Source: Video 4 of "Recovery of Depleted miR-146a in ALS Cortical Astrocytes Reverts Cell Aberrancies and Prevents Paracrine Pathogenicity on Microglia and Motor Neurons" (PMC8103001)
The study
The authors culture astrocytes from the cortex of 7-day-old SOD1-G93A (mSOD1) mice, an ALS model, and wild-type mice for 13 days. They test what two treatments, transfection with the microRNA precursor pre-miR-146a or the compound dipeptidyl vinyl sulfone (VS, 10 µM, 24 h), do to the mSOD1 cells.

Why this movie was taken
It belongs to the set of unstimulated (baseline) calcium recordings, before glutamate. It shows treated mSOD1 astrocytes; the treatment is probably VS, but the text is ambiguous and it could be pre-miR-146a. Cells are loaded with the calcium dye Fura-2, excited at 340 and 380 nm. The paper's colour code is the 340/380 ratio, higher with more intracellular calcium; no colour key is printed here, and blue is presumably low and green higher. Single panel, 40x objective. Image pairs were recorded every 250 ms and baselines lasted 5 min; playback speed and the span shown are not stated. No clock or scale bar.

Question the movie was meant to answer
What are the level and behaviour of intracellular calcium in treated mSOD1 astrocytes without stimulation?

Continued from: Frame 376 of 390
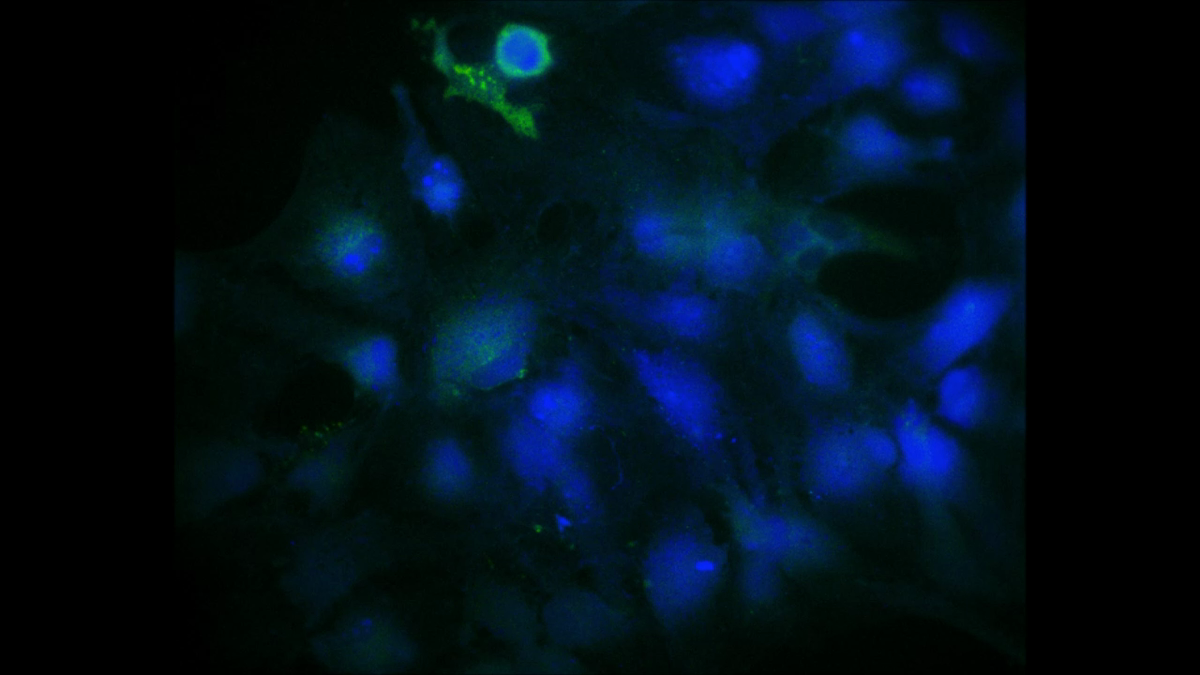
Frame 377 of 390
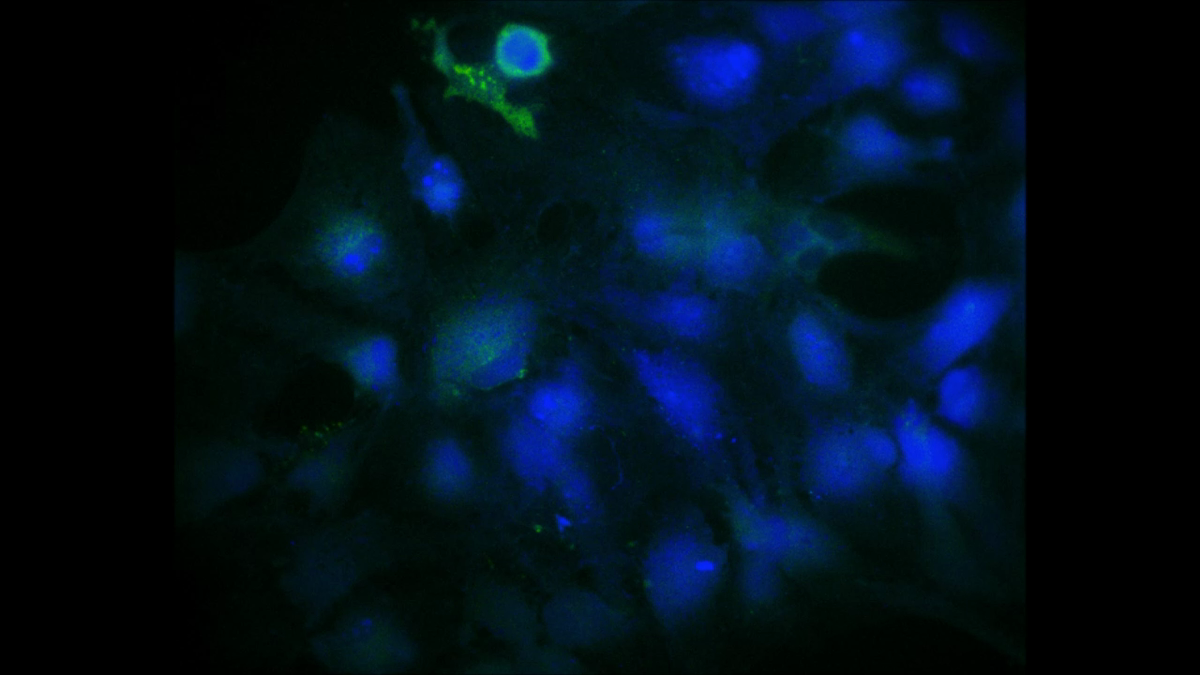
The astrocytes cannot change over this step, because frames 376 and 377 repeat the same calcium image. The soma with the short tapered process is still shown at its raised Fura-2 ratio, the oval cell is near its starting level, most other somata are low, and the rounded, granular and broad, flat cells are high.

The match is therefore no evidence that calcium is steady, nor that the tapered soma's new rise is sustained; a later image would be needed to show whether it clears like its earlier one.

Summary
Treated mSOD1 astrocytes mostly rest at a low Fura-2 ratio, which suggests leak and entry are balanced by extrusion and ER reuptake, while individual cells and patches of thin cytoplasm signal separately. The oval astrocyte beside the large gap rises at frames 91–136 (peak 106), is back by 151, and rises again less strongly at 181–196. The slender astrocyte fires hardest: its process near the soma rises at 136, the whole cell at 151, with recovery by about 196. A soma with a short tapered process rises at 166–241 and again at 376; a flat sheet of cytoplasm fires at 226 only; a soma beside the hazy central cells rises slowly from 271, peaks at 331 and is at rest by 376; a broad soma and the small rounded body at its edge step up together at 301. One thin patch brightens three times (46, 121–151, 256). IP3-receptor release, probably with calcium entry, could produce these events, but the movie does not identify the source. No wave is visible. The rounded, granular and broad, flat cells stay raised.

The file holds only 26 calcium images, each shown for 15 frames, so one frame is not one 250 ms pair. If they sample the 5 min baseline evenly, they are about 12 s apart; the true spacing is not stated. The first image matches the last ones in position, focus and several cells' ratios, so it may be out of order.

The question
Without stimulation, calcium in treated cells is mostly low, with frequent small, local transients and a few lasting elevations. Frame 76 shows most somata at rest; 136–196 the clearest transient; 91–151 and 181–211 the oval cell's two rises; 226 the one-image event; 271–376 the slowest. The movie answers the question partly. Without a ratio key or calibration, "low" is only relative, and events shorter than the sampling gap are missed. It cannot show that treatment lowered or quieted calcium: that needs matched untreated mSOD1 and wild-type recordings, and the treatment is uncertain. Nor would a low resting level by itself mean correction, since untreated spinal-cord SOD1-G93A astrocytes already rest lower than controls, with less SERCA2, lower ER calcium and larger store-operated entry (PMC6829245).

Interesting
First, the slender cell's signal appears in the process next to the soma one image before the soma itself. This suggests that the process is where firing starts, with moderate confidence because it rests on a single image. Faster imaging of process and soma, with IP3-receptor block or external calcium removed, would test it.

Second, durations differ: the flat sheet is raised in one image, the slender cell in about three, the oval in four and the soma beside the central cells in about seven. If images are about 12 s apart, these are tens of seconds and longer; elsewhere spontaneous events average about 9 s at half height in an astrocyte line (PMC9364045) and 15.5 s in control hippocampal slices (PMC6277884). The difference is clear, its cause is not. Blocking store-operated entry or SERCA, with per-cell traces, would help.

Third, the strongest transient does not enter the rounded body it touches, yet the broad soma and the small rounded body at its edge rise together. Coupling may be selective, or the latter two may be one cell; confidence is low. Dye transfer, a membrane stain and blocking gap junctions or ATP receptors, alongside untreated mSOD1 cells, would distinguish these.

